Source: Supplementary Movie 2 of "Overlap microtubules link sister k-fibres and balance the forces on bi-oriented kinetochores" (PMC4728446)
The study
The authors use a laser to cut k-fibres (bundles of microtubules that end at a kinetochore) in living metaphase cells, film the spindle, and combine this with a theoretical model to study how microtubules near sister kinetochores are arranged and how forces on kinetochores are balanced.

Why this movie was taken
It repeats the cutting assay in a second mammalian cell line, PtK1. The cell expresses the kinetochore protein Hec1-GFP (shown in magenta) and was injected with X-Rhodamine-tubulin, which labels microtubules (shown in green). Cells were treated with nocodazole for 60-90 min for the injection, then washed and left about 15 min before imaging. Single view, spinning-disc confocal, images taken every 2-3 s. The printed clock runs from -12 s to 33 s; an outermost k-fibre is cut at time 0. The exact cut site is not marked in the two frames seen. Scale bar 1 µm.

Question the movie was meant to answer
What, if anything, happens to the kinetochores and the microtubules around them after one k-fibre is cut?

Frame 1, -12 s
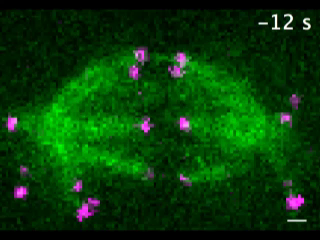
This PtK1 spindle is bipolar and intact, holding sister kinetochores apart under what is probably tension. Each k-fibre ends at a kinetochore, where Hec1, part of the Ndc80 complex, grips microtubule plus ends. Cohesin in the centromere resists the poleward pull, so sisters spread apart when both are attached. Here, X-Rhodamine-tubulin is concentrated toward the two poles and arches out to Hec1-GFP spots paired across the equator, about 2 µm apart. PtK1 sisters lie closer, at roughly 1 µm, when microtubules are removed.

The outermost k-fibres are bowed, which tension alone would not produce, since it would straighten them. Some compressive or bending load must also act, perhaps balanced by microtubules linking sister k-fibres. A thin band of tubulin does span the gap between sisters at the edge where two pairs lie close together. It is roughly half as bright as the adjoining k-fibre but well above the cytoplasm outside and the dimmer region just inside, so it is probably a bridging bundle with fewer microtubules. Cutting an outermost k-fibre will test whether its kinetochores relax alone or move with attached microtubules.

Not every chromosome has congressed: several Hec1 spots sit beside or beyond the poles, probably because the spindle is still recovering from nocodazole. The equatorial pairs nevertheless look bioriented. No cut has been made, so this is the baseline.

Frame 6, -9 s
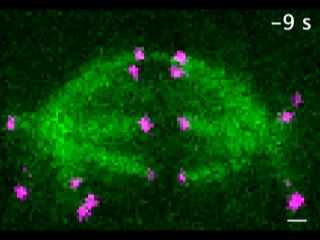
The spindle holds its metaphase force balance, with no sign yet of a cut. Over these 3 s the central sister kinetochores stay about 2 µm apart, as do the sisters of the outermost pairs where two lie close together, and their k-fibres keep their curvature. Poleward pull and centromere resistance therefore look nearly matched on this timescale. The dim pair on the opposite edge appears slightly closer together, but by only a pixel or two, so a slight focus change could account for it. The uncongressed chromosomes also remain near the poles.

The weak tubulin signal between the outermost sisters reappears in the same place, arching from one k-fibre to the other. That makes random noise less likely and favours real microtubules crossing the gap, possibly a bundle linking the sister k-fibres. Whether it is mechanically attached to them cannot be judged until one is cut.

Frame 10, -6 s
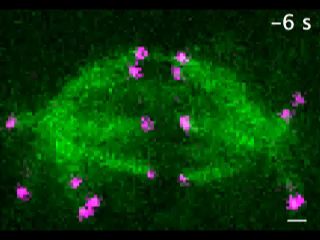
The spindle still holds its sister kinetochores in a near-steady force balance, and no k-fibre has been cut. The central and outermost sisters stay about 2 µm apart. The central pair and the closely spaced outer pairs may have drifted together toward one pole by less than 0.1 µm, without a change in stretch. In PtK1, chromosomes oscillate at roughly 1-2 µm/min, so a step this small in 3 s would fit one k-fibre shortening while its sister lengthens. It is also no more than one camera pixel and shared by several pairs, so I would not call it directed movement. The dim pair has regained part of its earlier spacing, so its apparent approach was probably fluctuation.

Tubulin between the outermost sisters is only slightly dimmer and lies along the same arch, still about three times brighter than the region just inside it. That persistence supports a real, thin bridging bundle rather than noise. A dip this small need not mean microtubule loss, since a slight focus change could cause it. Differences of this size set the baseline that a response to cutting must exceed.

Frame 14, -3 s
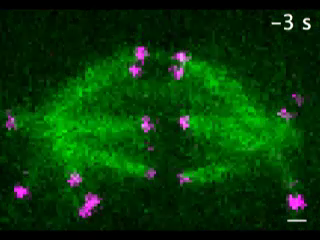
The bioriented kinetochores remain in force balance, with no sign of a cut. The central and outermost sisters stay about 2 µm apart, and the dim pair keeps its shorter spacing, all to within about one camera pixel. The possible shared drift noted at -6 s has not grown into a clear movement, so it was probably fluctuation.

The central pair's k-fibres now stand out better, with tubulin traceable from each polar region to its Hec1 spot, which supports end-on attachment to opposite poles. This probably reflects a slight focus shift rather than new polymer, because several pole-side Hec1 spots dim over the same interval.

The tubulin band between the outermost sisters is at its dimmest so far, by about a quarter from -9 s, but it still stands well above the cytoplasm outside and the region just inside. A bridging bundle therefore remains the likeliest reading, and a drop this small cannot be read as disassembly. Sister spacing, k-fibre curvature and the position of this band together give the baseline for judging the cut.

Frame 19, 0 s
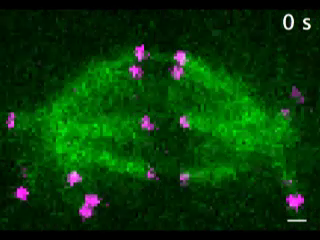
The outermost kinetochores have not yet responded visibly to the cut. The clock marks this as the moment of cutting, but both outer pairs keep their roughly 2.1-2.2 µm sister spacing, and neither k-fibre shows a clear gap or a swinging stub. Loss of poleward pull on one side should let the stretched centromere recoil, so either this image was taken before or during severing, or too little time has passed for the chromatin to relax against viscous drag. The k-fibre on one side of the dim pair looks fainter, but its kinetochore has barely moved and tubulin elsewhere fluctuates similarly, so I would not call that the cut site.

A thin tubulin line still joins the outermost sisters, nearly continuous with the outer edges of their k-fibres, as at every time since -12 s. A structure this persistent along one arch is probably a bridging bundle. Whether it carries load remains untested.

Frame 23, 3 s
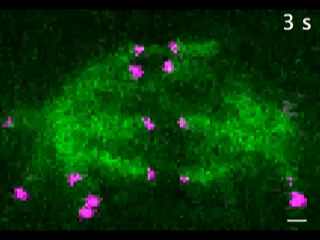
The laser has severed k-fibre microtubules on one side of both outer pairs, releasing tension and bending load. A stub about 2 µm long stays attached to the outermost kinetochore and has swung outward, separated from the pole by a tubulin-poor gap. Tubulin falls by more than half over about 2.5 µm of this half-spindle, from the outer edge nearly to the central k-fibre, so the loss exceeds one k-fibre. Direct laser damage and depolymerization from new plus ends on the pole side probably both contribute.

The outermost sisters recoil from about 2.1 to 1.8 µm, mainly because the cut-side kinetochore moves about 0.35 µm toward its sister. It also moves about 0.5 µm outward, and its sister follows outward by over 0.1 µm. Centromere elasticity explains the approach, but not the outward swing, which fits release of a compressed, bent bundle. The tubulin band between these sisters is as bright as before the cut and has moved outward with them by about 0.4 µm, now nearly in line with the stub. That is what a bridging bundle joined to both k-fibres would do.

The neighbouring pair shortens even more, from 2.2 to 1.7 µm, and its cut-side kinetochore also moves outward by about 0.3 µm, so its k-fibre was probably cut too. The central sisters narrow by about 0.2 µm while the dim pair keeps its spacing, so the loss of tension reaches beyond the outer pairs without involving the whole spindle.

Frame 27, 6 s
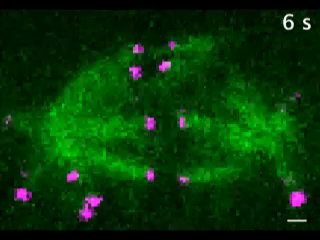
The severed outermost k-fibre and its kinetochores keep rotating outward as one unit, while the fast recoil is largely over. The sisters shorten by less than 0.1 µm, compared with about 0.3 µm over the previous 3 s, so the centromere has probably released most of the stretch it can lose quickly. The cut-side kinetochore edges outward by about 0.1 µm, and the free end of its stub tilts outward too, bringing the stub nearly into line with the sister axis. A hinge at the kinetochore would not ensure this alignment. A stiff link between sister k-fibres would. The tubulin band between them is dimmer than at 3 s but still distinct, and it lies about 0.3 µm inside the sister line, as it would if a bridging bundle joined the k-fibres a little away from the kinetochores.

The stub remains about 2 µm long, so its exposed minus ends are not visibly depolymerizing, and no microtubules have yet clearly rejoined it to the pole.

The neighbouring pair narrows further, to just under 1.6 µm, mainly because its cut-side kinetochore still moves toward its sister. The central pair narrows by only about 0.1 µm more, but in the same direction as at 3 s. Its tension may be falling too, although its changed spot shapes may reflect focus.

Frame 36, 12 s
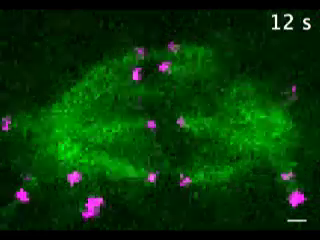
The outward swing of the severed k-fibre and its kinetochores has ended and may be reversing. The cut-side outermost kinetochore stays near its outermost position until 9 s, then both sisters sit about 0.15 µm further inward at 12 s. Other kinetochores mostly shift the same way, but by less, so part of this is whole-spindle drift. The stub's free end, tilted outward at 6 s, flattens and then slants slightly toward the spindle. That suggests the released bending load is spent and something now pulls the stub back. In other mammalian spindles, dynein and NuMA act on the new minus ends of cut k-fibres and draw them poleward (PMC5706958), a plausible cause here.

Tension is not visibly restored: the outermost sisters remain about 1.7-1.8 µm apart, and a tubulin-poor gap still separates the stub from the pole. A band of tubulin still links these sisters, slightly inside their axis. It stays beside them at the end of the swing, which fits a bridge carried along with them.

The neighbouring pair reaches its shortest spacing, just under 1.5 µm, at 9 s and is about 1.5 µm at 12 s, so its recoil has also ended. The central pair, now near 1.6 µm, keeps narrowing, so some tension loss may extend beyond the cut region, though independent oscillation or tilt could explain it.

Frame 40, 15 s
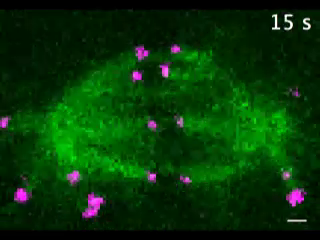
The severed k-fibre and its kinetochores are now turning back toward the spindle, probably because the stub is being recaptured. The cut-side outermost kinetochore moves inward by about 0.1 µm and the neighbour's cut-side kinetochore by about 0.2 µm, while their sisters move less. The central and dim pairs barely shift in that direction, so whole-spindle drift does not explain this step, and the reversal suspected at 12 s looks more secure.

The outermost stub slants inward, and a faint arc of tubulin now runs from its end toward the pole. New microtubules along which motors pull the stub could produce this, but the arc is near background and needs to persist. Two separate stubs end at a similar distance from their kinetochores, favouring a cut through the neighbour's k-fibre too.

Tension has not recovered: the outermost sisters remain about 1.8 µm apart and the neighbours about 1.5 µm, and the central sisters have closed further, to about 1.45 µm. Tubulin between the outermost sisters now lies about 0.4 µm inside their axis and merges with interior signal, so it no longer tests the bridge well.

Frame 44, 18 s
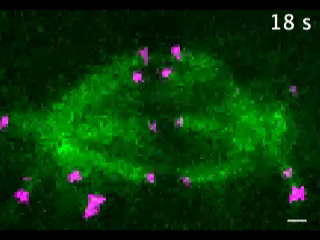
The severed k-fibre continues to turn back toward the spindle, and its link to the pole may be re-forming. The outermost cut-side kinetochore moves inward by about another 0.15 µm. Its sister moves by roughly 0.1 µm, but that Hec1 spot has also dimmed and elongated, so its position is less certain. The neighbours shift inward by just under 0.1 µm, and the central and dim pairs drift slightly the same way, so only part of this step belongs to the cut chromosomes.

The two stubs are no longer distinct. Their tubulin forms a diffuse band slanting inward, with faint signal continuing along the arc toward the pole. Its persistence since 15 s favours real microtubules spanning part of the gap, probably guiding motor-driven recapture, though defocus could also blur the stubs.

Tension has not returned: the outermost sisters are about 1.6-1.7 µm apart and the neighbours still about 1.5 µm. Reconnection therefore seems to be moving the stub before it can stretch the centromere. Tubulin between the outermost sisters is too weak to test the bridge.

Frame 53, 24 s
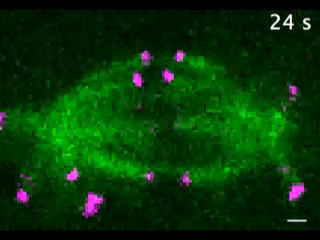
The severed k-fibre keeps being drawn back into the spindle, and its connection to the pole looks more continuous. The outermost cut-side kinetochore moves inward by about 0.25 µm over 6 s and its sister by only about 0.1 µm, so their axis turns until the pair is nearly level. The neighbours also move inward, by 0.1-0.2 µm. The dim pair shifts slightly the opposite way, so whole-spindle drift cannot explain this return.

A tubulin arc now runs from the outermost kinetochore toward the pole, clearest at 21 s, making recapture more likely. Motors pulling the stub along neighbouring microtubules could do this, though no motor is labelled.

The outermost sisters measure about 1.8 µm apart, as at 15 s, so the lower 18 s value probably reflected the distorted sister spot. With neighbours at about 1.6 µm, tension is not clearly restored. The central pair's Hec1 nearly vanishes, probably through leaving focus, so its stretch is unreadable. No distinct bridge is visible between the outermost sisters.

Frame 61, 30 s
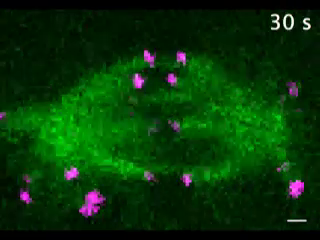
The recaptured k-fibres may be starting to pull on their kinetochores again, not just turning them inward. The neighbouring sisters hold near 1.6 µm until 27 s, then reach about 1.75 µm at 30 s, mainly because the cut-side kinetochore moves poleward by about 0.15 µm while its sister barely moves. That is what renewed poleward force would do, but it rests on one frame and one or two camera pixels. This kinetochore also keeps sinking inward, by nearly 0.2 µm since 24 s, and its sister sinks by about half as much.

The outermost pair instead shifts slightly toward the cut-side pole and inward, without stretching: its sisters are about 1.7 µm apart. Tubulin beyond them now merges into the spindle edge, with no separate stub or clear gap, which fits reincorporation, though defocus could hide a gap. A bridge cannot be resolved clearly from the surrounding microtubules.

The central Hec1 spots reappear at 27 s only about 1.1 µm apart, near the relaxed PtK1 length, then dim again unevenly. Tilt out of focus is likelier than complete tension loss.

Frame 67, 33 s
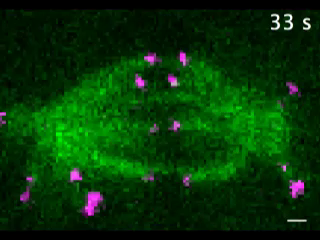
The spindle has taken the cut k-fibres back into its outline, but the force on their kinetochores is only partly restored. The neighbouring sisters hold at about 1.7 µm, so the stretch seen at 30 s was not a one-frame fluctuation, yet it has not grown. The outermost sisters also stay near 1.7 µm, short of their 2.1 µm before the cut. The uncut dim pair remains near 2 µm, so the spindle has not lost tension everywhere. Both cut-region pairs shift together by about 0.1 µm along the spindle axis, as do some pole-side Hec1 spots, so this is probably drift.

Tubulin forms a continuous curved edge beyond the outermost kinetochores, close to its line before the cut and with no separate stub, supporting reincorporation. The intact k-fibres on the other side of the same pairs now lie about 0.3-0.5 µm deeper than before the cut, so the sister k-fibres have settled into a new shape, not simply reversed their swing. Tubulin between the outermost sisters lies just inside their axis and cannot be separated well from interior microtubules, so the best evidence for a bridge remains the band that swung outward with them just after cutting.

Both central Hec1 spots are now visible, still about 1.1 µm apart, which weakens my tilt explanation at 30 s; real centromere relaxation is possible.

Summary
The metaphase spindle holds sister kinetochores apart by balancing poleward k-fibre pull against centromere elasticity. Its bowed outer k-fibres also imply a compressive load. From -12 to 0 s this balance held, with the outermost sisters about 2.1 µm apart and a thin tubulin band joining them. By 3 s the spindle had lost k-fibre continuity between those kinetochores and one pole, and probably in the neighbouring k-fibre too. The outermost sisters recoiled to about 1.8 µm and the neighbours, further, from 2.2 to 1.7 µm. By 6-9 s the cut-side kinetochore had swung outward about 0.7 µm with its roughly 2 µm stub, and its sister followed by less. The stub showed no visible shortening while it could be distinguished.

The swing stopped around 9-12 s. From about 15 s the kinetochores turned back inward, while a tubulin arc appeared toward the pole, probably reflecting motor-driven recapture. By 30-33 s tubulin formed a continuous spindle edge again. Tension returned only partly: the outermost and neighbouring sisters were each about 1.7 µm apart, against 2.1-2.2 µm initially.

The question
Cutting releases both tension and bending load: the sisters approach, and the kinetochores swing outward with the severed stub. The movie answers clearly for the kinetochores. Comparing -3 s with 3 and 6 s shows the response; 12-33 s shows the return.

For the microtubules between sisters it gives good but not complete evidence. A tubulin band, clearly above its surroundings, joins the outermost sisters at every time before the cut. At 3 s it is about as bright and has moved outward by about 0.4 µm with them, and it stays beside them, dimmer, to 12 s. This fits a bridging bundle attached to both k-fibres, and the same group reports such joint movement in HeLa, U2OS and PtK1 cells (PMC5845649). After 15 s the band cannot be separated well from interior microtubules. Stiffness at the kinetochore and centromere could also contribute, more than one k-fibre was probably cut, and this is one cell, so a load-bearing role is not proven here.

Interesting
The central sisters hold near 2.0 µm until the cut, lose 0.2 µm by 3 s, then narrow steadily to about 1.1 µm, while the dim pair goes from about 1.7 to 2.0 µm. Tension may have shifted between chromosomes, or the central pair may have lost nearby supporting microtubules, since tubulin fell by more than half between it and the stubs. The onset at the cut is fairly secure; the cause is not, because the spots also dim and tilt shortens apparent spacing. Fast z-stacks with sham cuts beside the spindle would test this.

The neighbouring pair ends about 0.5 µm deeper in the spindle than before the cut, of which roughly 0.1-0.2 µm is shared drift. The intact k-fibres on the other side of the outer pairs also end about 0.3-0.5 µm deeper. Recapture may attach the stubs to more interior microtubules and draw the sister k-fibres in with them. I am moderately sure of the displacement, not the cause. Inhibiting dynein or depleting NuMA, with longer imaging, would test the recapture route.

Chromosomes beyond the cut-side pole shift sideways toward the cut edge by about 0.5-0.9 µm. The brightest stays still until about 3 s and then moves steadily, so most of the shift follows the cut, although one spot near the pole was already drifting. Losing outer k-fibres may let astral or polar microtubules pivot around the pole, or these chromosomes may simply be congressing. The movement is fairly secure; the cause is a guess. Labelled centrosomes in cut and sham-cut cells would test it.

